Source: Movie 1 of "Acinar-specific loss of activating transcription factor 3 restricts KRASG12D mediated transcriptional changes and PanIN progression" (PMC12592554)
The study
The authors compare pancreatic epithelial cells from wild-type mice, mice with tamoxifen-induced KRAS G12D, and KRAS G12D mice also lacking ATF3. They follow the cells in culture and examine gene expression and tissue after pancreatic injury.

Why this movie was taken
It is the wild-type (C57Bl/6) control in a set of three, one per genotype. Acinar cells, the enzyme-secreting cells of the pancreas, were isolated by collagenase digestion, filtered through 70 µm mesh and plated at 50,000 cells per well on a 1:1 mix of rat tail collagen and DMEM/F12. Single panel, transmitted light (the matching figure says phase contrast), no fluorescent marker. The printed clock runs from 0 to 3 d 12 h in the usable frames; the interval is probably 6 h, but the paper does not state it for these cultures. Scale bar 2.40 mm; field 10.28 x 8.19 mm.

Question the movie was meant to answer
Do wild-type acinar cell clusters change shape or organisation in collagen over several days, for example towards duct-like structures, and if so when and how many?

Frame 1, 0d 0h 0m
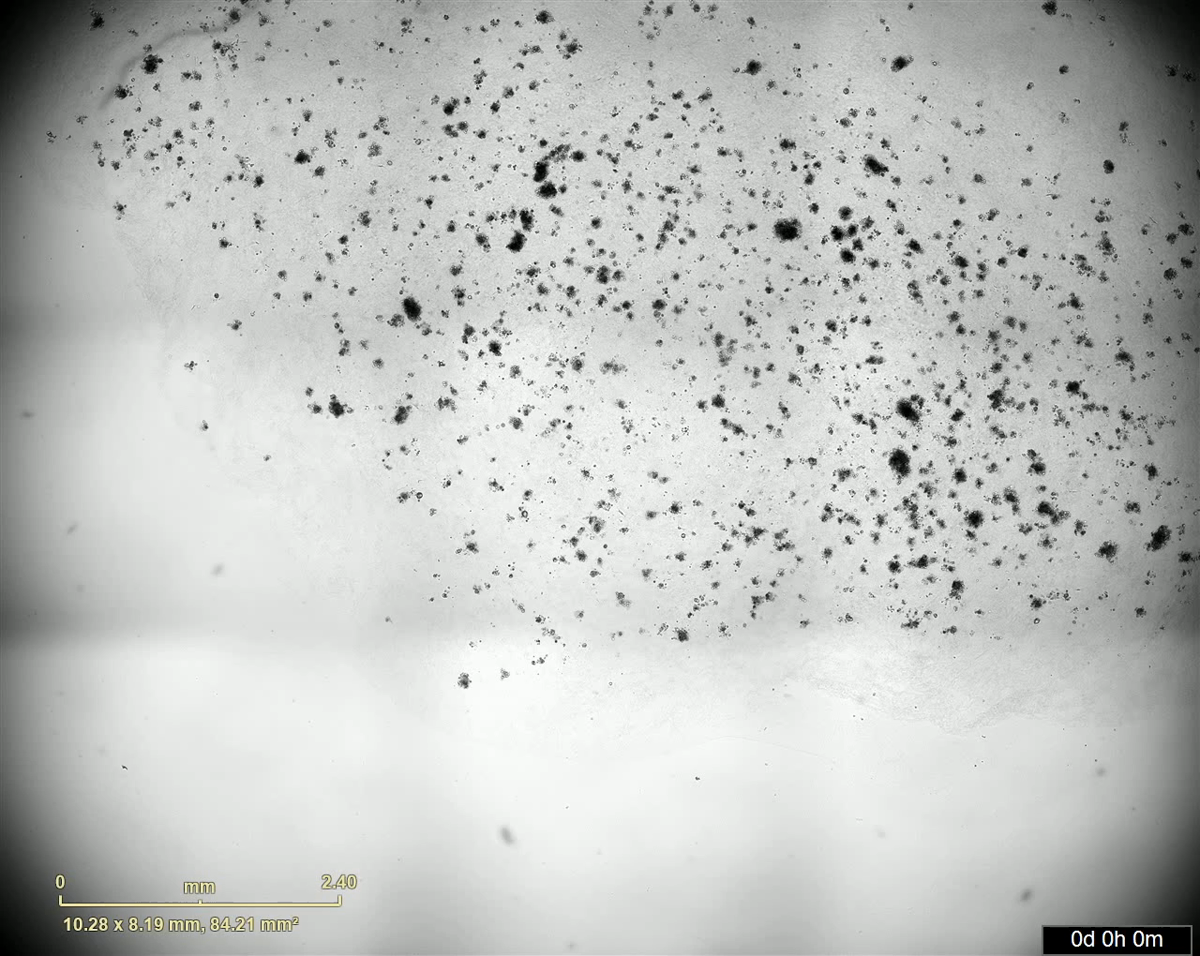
These are acinar units from a wild-type pancreas: small groups of pyramidal cells that make digestive enzymes, pack them into zymogen granules at the apical side, and normally release them into a shared lumen draining to a duct. Collagenase has cut them from their ducts, basement membrane and neighbours, and they now sit with fibrillar collagen. In other work, isolation stress plus growth factor signalling through EGFR, RAS and ERK can push such cells to shut down their enzyme programme and become duct-like, called acinar-to-ductal metaplasia, seen in collagen as hollow cysts. Oncogenic KRAS holds that signal on; this control asks how far normal cells go without it.

At time zero nearly all the acini look freshly isolated: dark, compact, knobbly clusters tens of micrometres to about 100 µm across, among single cells or fragments. Their darkness fits thick, granule-packed cells, although this low magnification could hide small lumens and cannot tell living from dying cells. At least one central unit is already a small ring with a clear centre, and another near the sparse margin is a smaller, dimmer one. These are probably duct pieces that sealed during isolation, since acini have had little time to convert. A few masses approach 200 µm, more than the 70 µm mesh should pass, so acini have probably clumped after filtering. The clusters are unevenly spread and end along what is probably the gel's margin, so local density varies.

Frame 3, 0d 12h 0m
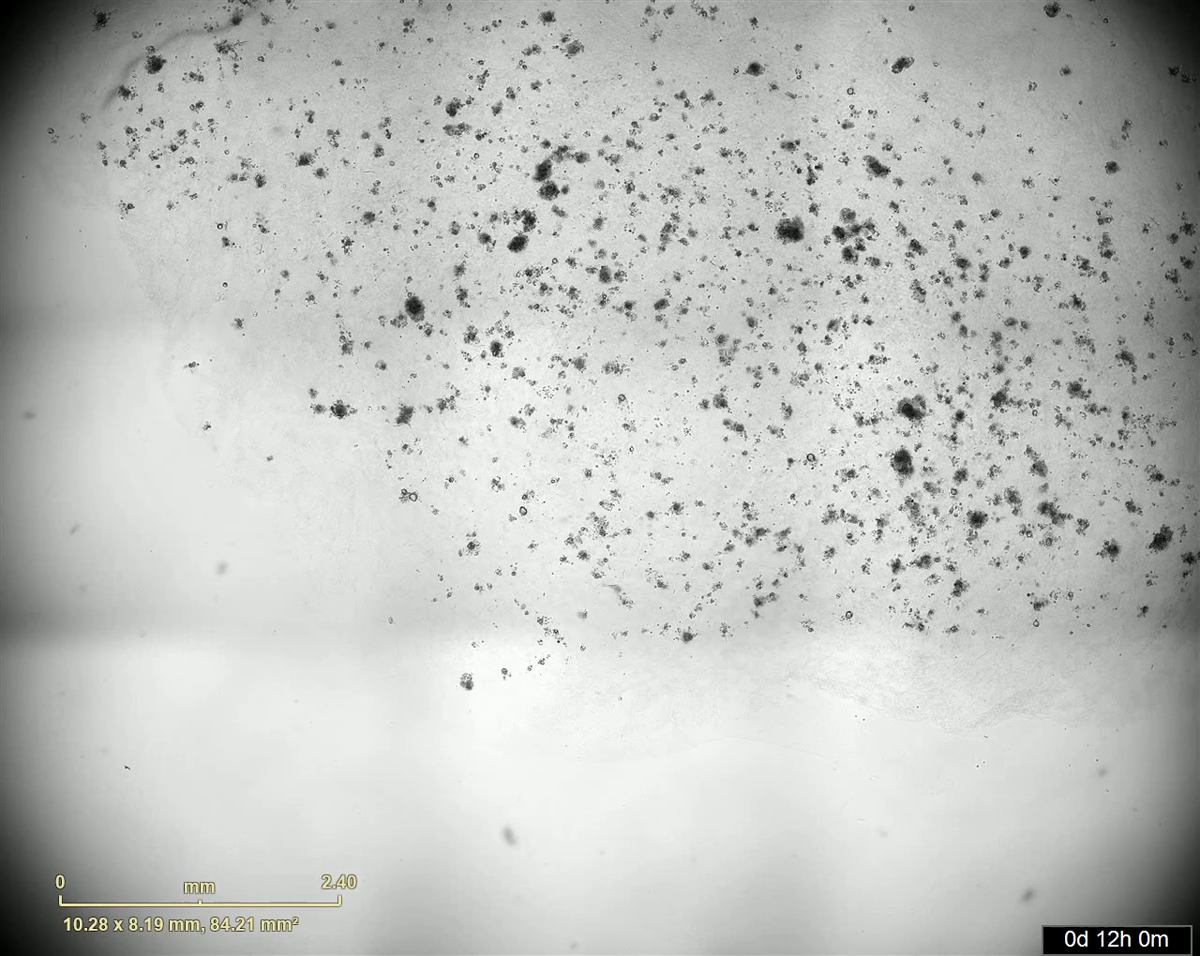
The acini are loosening, and a few small units enclose fluid and swell. Over 12 hours most clusters pale progressively, with the densest dark area falling by about half, and their edges become more granular, with individual rounded cells standing out, while the largest stay dense. The paling probably combines looser packing with loss of zymogen granules, by secretion or autophagy. Early death after isolation would look similar.

A handful of smooth-rimmed, clear-centred rings, roughly 50-80 µm across, are now visible. The central ring present at time zero is wider, and the small one near the sparse margin has grown by about half across its rim and cleared, as expected if a closed epithelium pumps in ions and water follows. In other work, even KRAS-mutant acini on Matrigel needed about 2.5 days for half to convert (PMC9440259), so rings this early may be sealed duct fragments; swollen dying cells are another possibility.

Most clusters hold their positions, with no obvious gel contraction. The marginal ring is an exception: it has closed in on its neighbouring cluster, which has formed a small ring of its own, until the two touch. Traction through the collagen between them could do this.

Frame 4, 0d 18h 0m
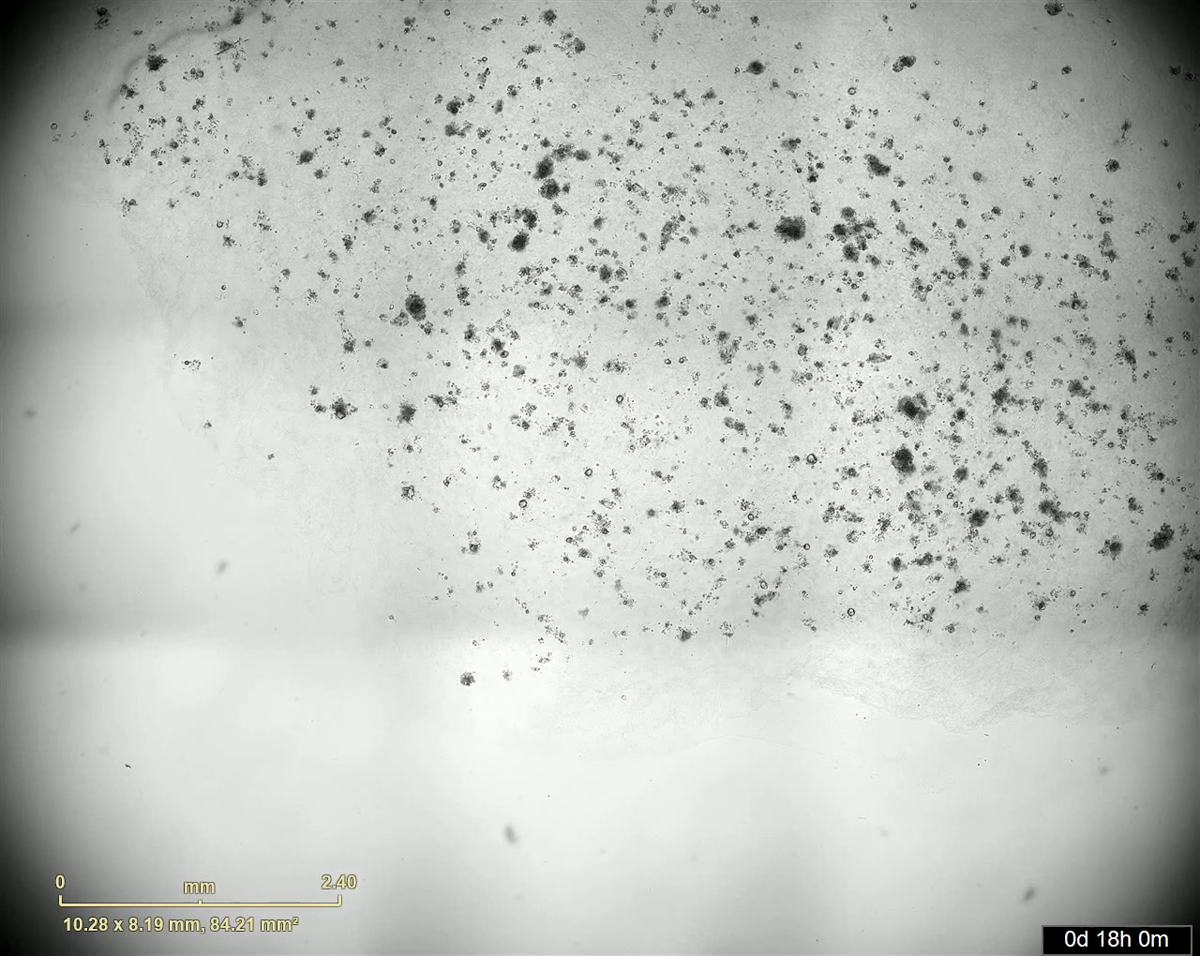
Small clusters are increasingly becoming hollow. In the central culture, clear-centred rings rise from about five at 12 hours to roughly a dozen, most about 50-80 µm across. At least one new ring sits where a small, dark, solid cluster was, so at least some form by reorganisation on the spot: cells probably polarise around a shared lumen and pump in ions, with water following. That weakens my suggestion that the rings are only sealed duct fragments, though a duct piece could look solid before it swells. Calling this acinar-to-ductal metaplasia would need marker evidence.

The structures also interact. The touching pair near the sparse edge has become one ragged body with a pale centre, so the two rings are probably merging rather than simply collapsing. The oldest central ring, present since time zero, has moved toward a neighbouring cluster that is itself starting to hollow; cells pulling on the collagen between them could draw them together. Another central ring is no longer clear, through collapse, rupture or a shift out of focus.

Most acini remain granular groups of loosened, rounded cells, and the largest masses stay dense, where any lumen would be hidden. Hollowing is therefore a minority response so far, occurring without induced oncogenic KRAS.

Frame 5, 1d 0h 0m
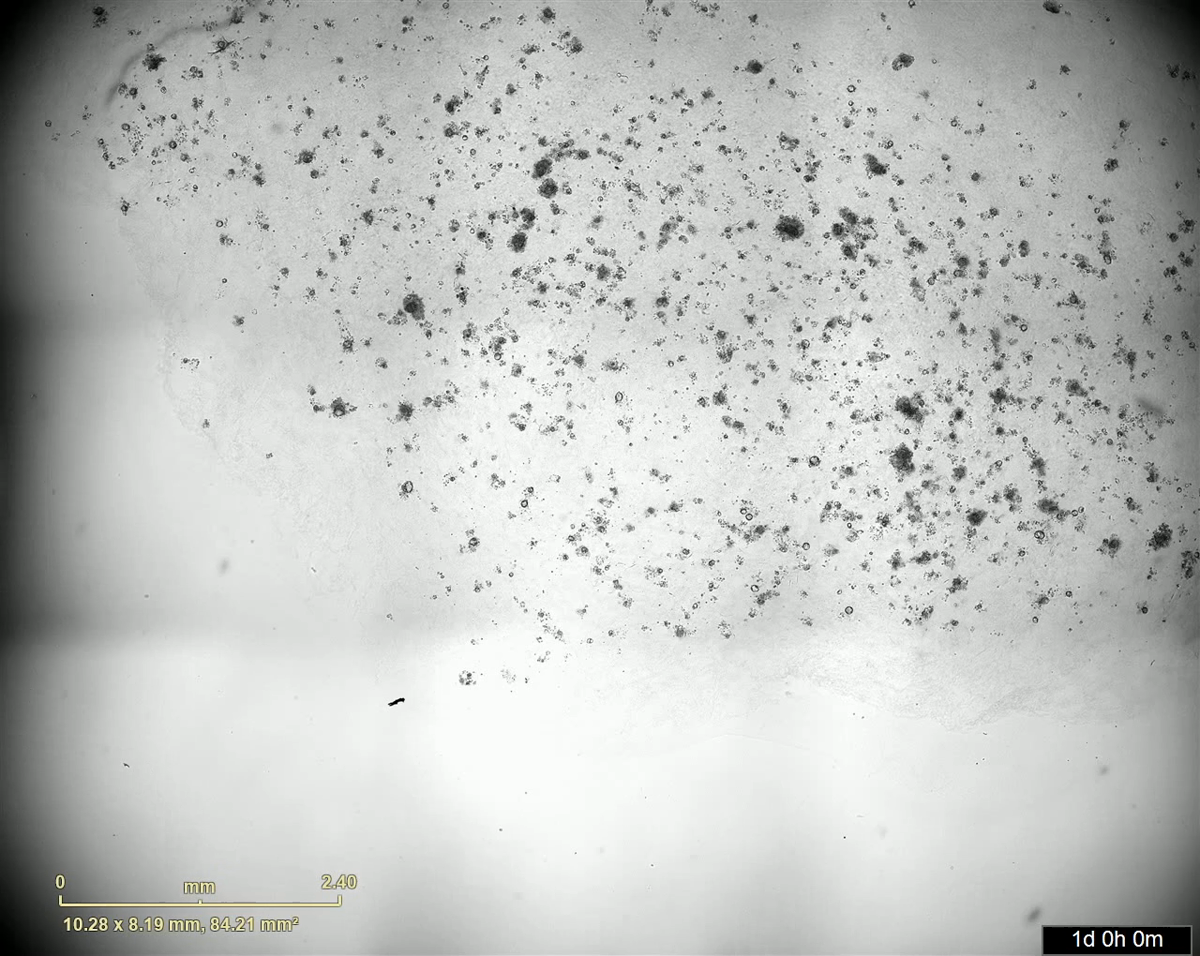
Lumen formation is reaching larger clusters, and neighbouring cysts are combining, while other acini come apart. Near the sparse margin, the ragged body made by two touching rings is now a single oval, clear-centred cyst about 100 µm long, with granular cells still on one side. Fusion is the simplest reading: the walls joined and the two spaces became one. In other work on pancreatic spheres, many lumens also reduce to one by fusion, driven mainly by rising luminal pressure (PMC12238380), although that was within one sphere. A neighbouring larger, dark cluster shows a wider clear space than the pocket at its edge at 18 hours, so hollowing is not confined to small units.

In the central culture, the cluster beside the oldest ring has itself hollowed, so two rings now lie close together. Opening within six hours fits polarised cells sealing a lumen with tight junctions and pumping in ions, with water following. It is probably too fast to need much division. Granular cells left outside a wall may have been excluded, or be dying.

By contrast, an outlying dense cluster has loosened into separate rounded bodies without forming a cyst, probably through lost adhesion or death. Most acini remain granular, and most clusters hold their positions.

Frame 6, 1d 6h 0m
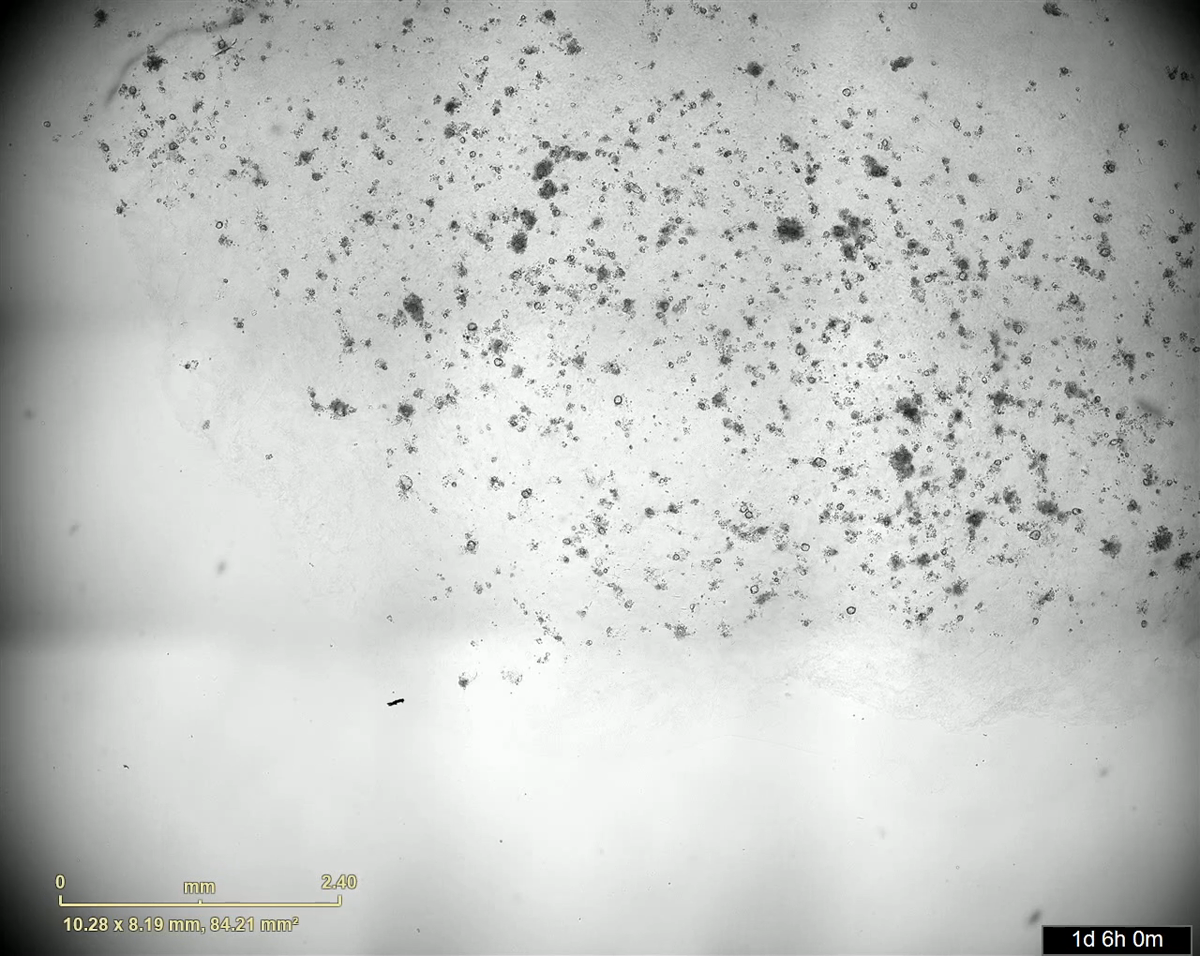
The cysts are behaving as pressurised, unstable epithelial shells: some enlarge or merge while others lose their clear lumen. The oval cyst near the sparse margin has widened from roughly 70 to 100 µm in mean diameter, and its wall is thinner and paler, with granular cells still attached at one end. Continued ion and water secretion could stretch its wall this way, although early rupture is possible. In the central culture, the oldest ring and its newly hollow neighbour have come into contact, with two clear spaces side by side behind a shared wall and thin tracks trailing behind them. This is a second pairing like the one that gave the oval cyst. Several other isolated rings persist, and a clear ring within a granular group near the culture's left side is still open.

The large cluster's previously sharp clear space has become indistinct, through leakage, collapse or a focus change, so its hollowing may not be stable. The outlying cluster I described as coming apart is now a compact dark knot beside a faint, thin-walled arc, so that reading was too final; its cells may have re-adhered, or a swollen cavity may have deflated.

Most acini remain granular and in place, so stable lumens are still a minority outcome.

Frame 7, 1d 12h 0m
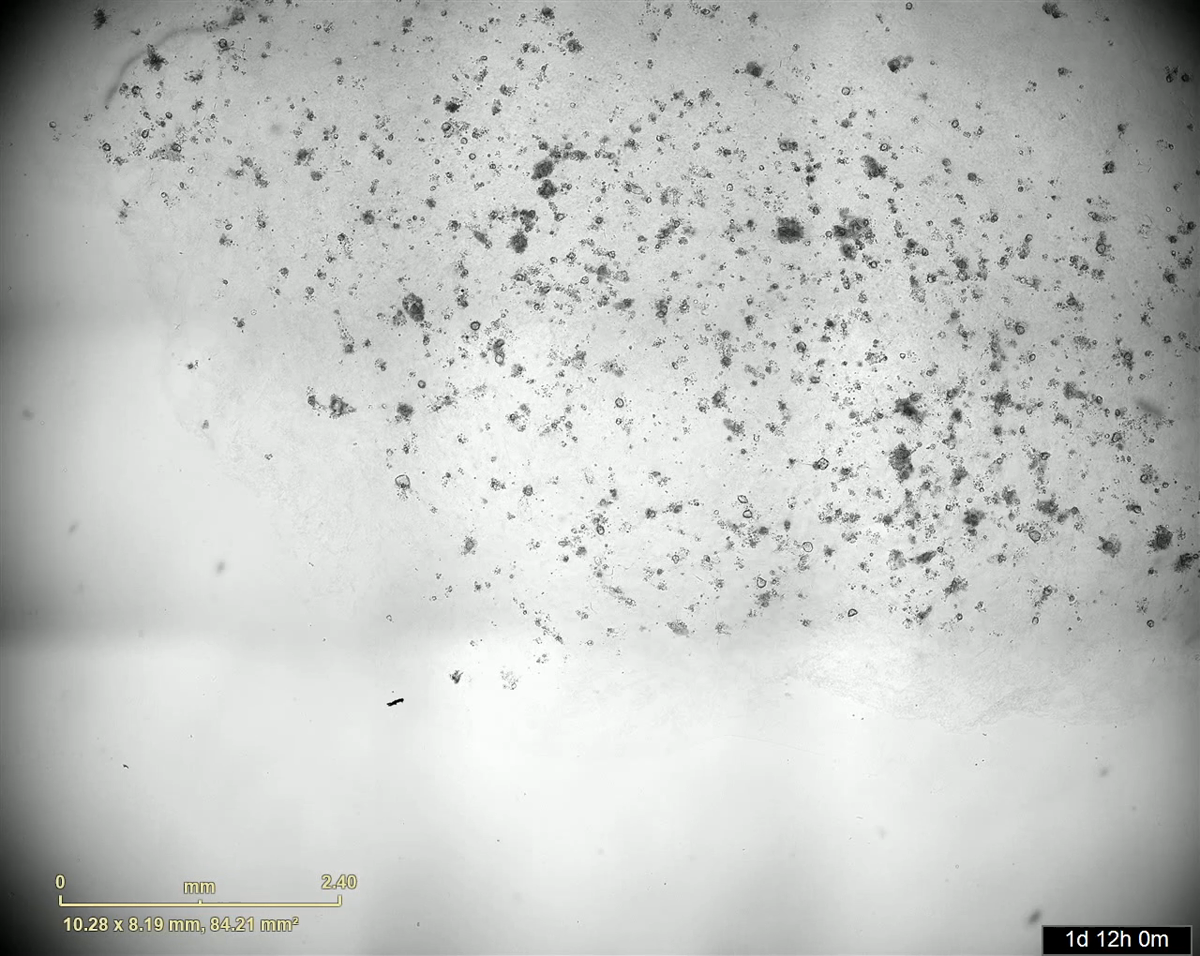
The acini are still opening fluid spaces, but individual cysts differ in whether they hold them. In the large dark cluster near the sparse margin, pale pockets now show between dense cells. The neighbouring ragged cluster whose space was indistinct at 30 hours again has a clear centre, now nearer its middle. Lumens therefore seem able to form, or become visible again, within thick cell masses, so that loss was not permanent.

Near this group, a small unit has become a smooth ring, and some central cysts look wider and thinner-walled, which fits continued ion and water secretion. The oval margin cyst is shorter and sharper-rimmed at about the same mean diameter, so its expansion has stopped. The two touching central rings now form one rounded body with a greyer interior and only faint internal partitions, so they have fused, but the fused lumen is clouding, perhaps with shed cells. One previously round ring at the lower edge is now angular, suggesting partial deflation or uneven wall tension, while another near the margin has become granular through collapse or a focus change.

The outlying knot has lost its thin arc and shifted by several tens of micrometres, and a cluster at the lower margin has begun to elongate and move inward, perhaps by cell traction. Most acini remain granular and in place.

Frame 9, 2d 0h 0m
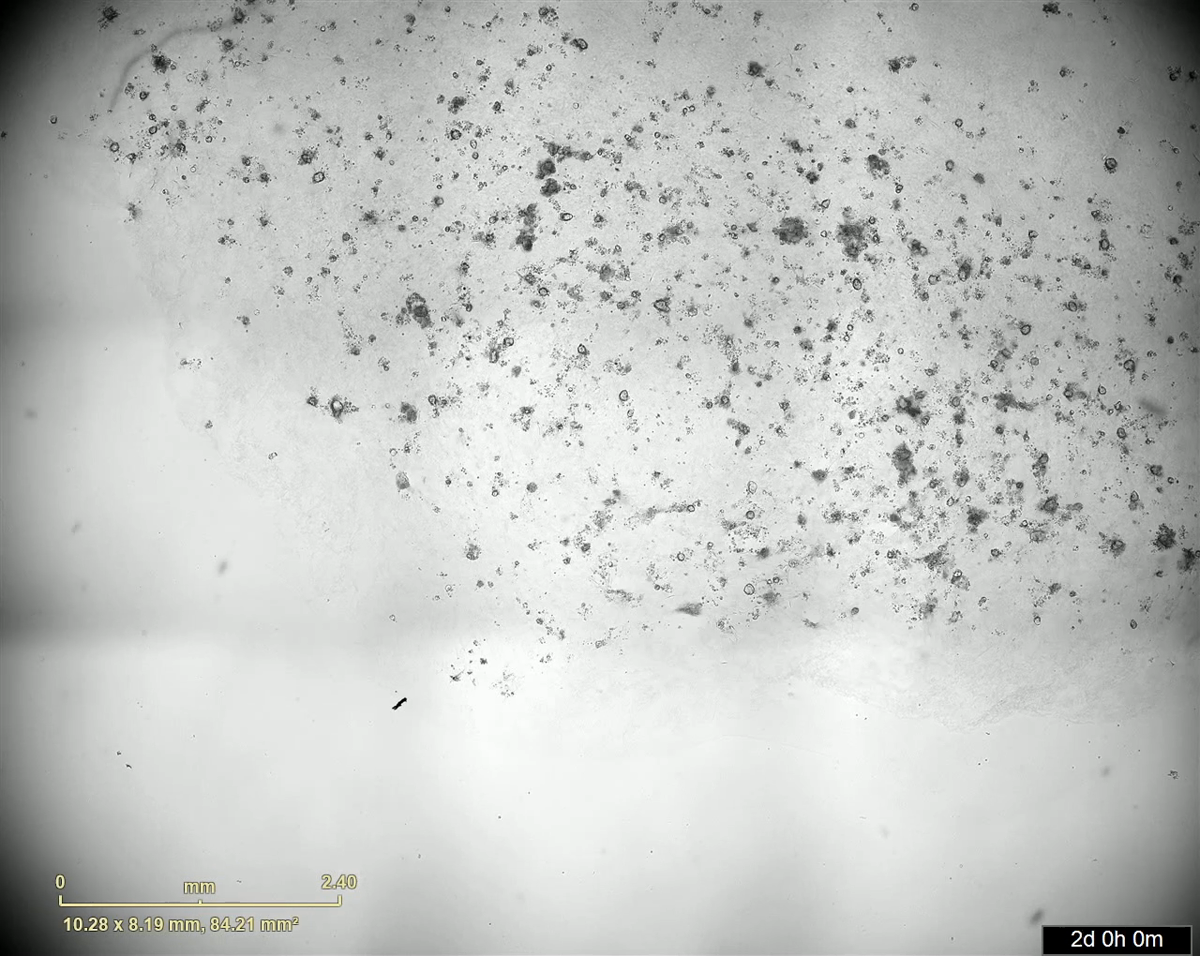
The cysts are turning over: some fill or fail while others open. The oval margin cyst, still clear at 42 hours, is now an opaque, granular body of roughly its former size, and the fused central pair has been a dense, round body about 90 µm wide since 42 hours. Neither has shrunk to a remnant, so cells or debris filling the lumen is as likely as leakage with the wall folding in. Another central ring became angular before vanishing, and the angular ring at the lower edge is now a small knot, both fitting deflation.

Meanwhile, the ragged cluster near the sparse margin has a clear centre inside a thick, dark wall, an upper-central dark cluster opened progressively into a triangular cyst, and a solid upper-left cluster became a smooth cyst by 42 hours that is still widening. Clear rings are now about as numerous as at any time so far, a few dozen across the culture.

The outlying knot put out thin, branching processes and then split into scattered bodies, so it did come apart. Clusters near the upper-left and lower margins have shifted inward, one by about 200 µm since 36 hours while flattening into a band, and a central group has become a streak. A first small cell-free gap shows in the lower culture. Cell traction on collagen is the likely cause, although gel drift could contribute.

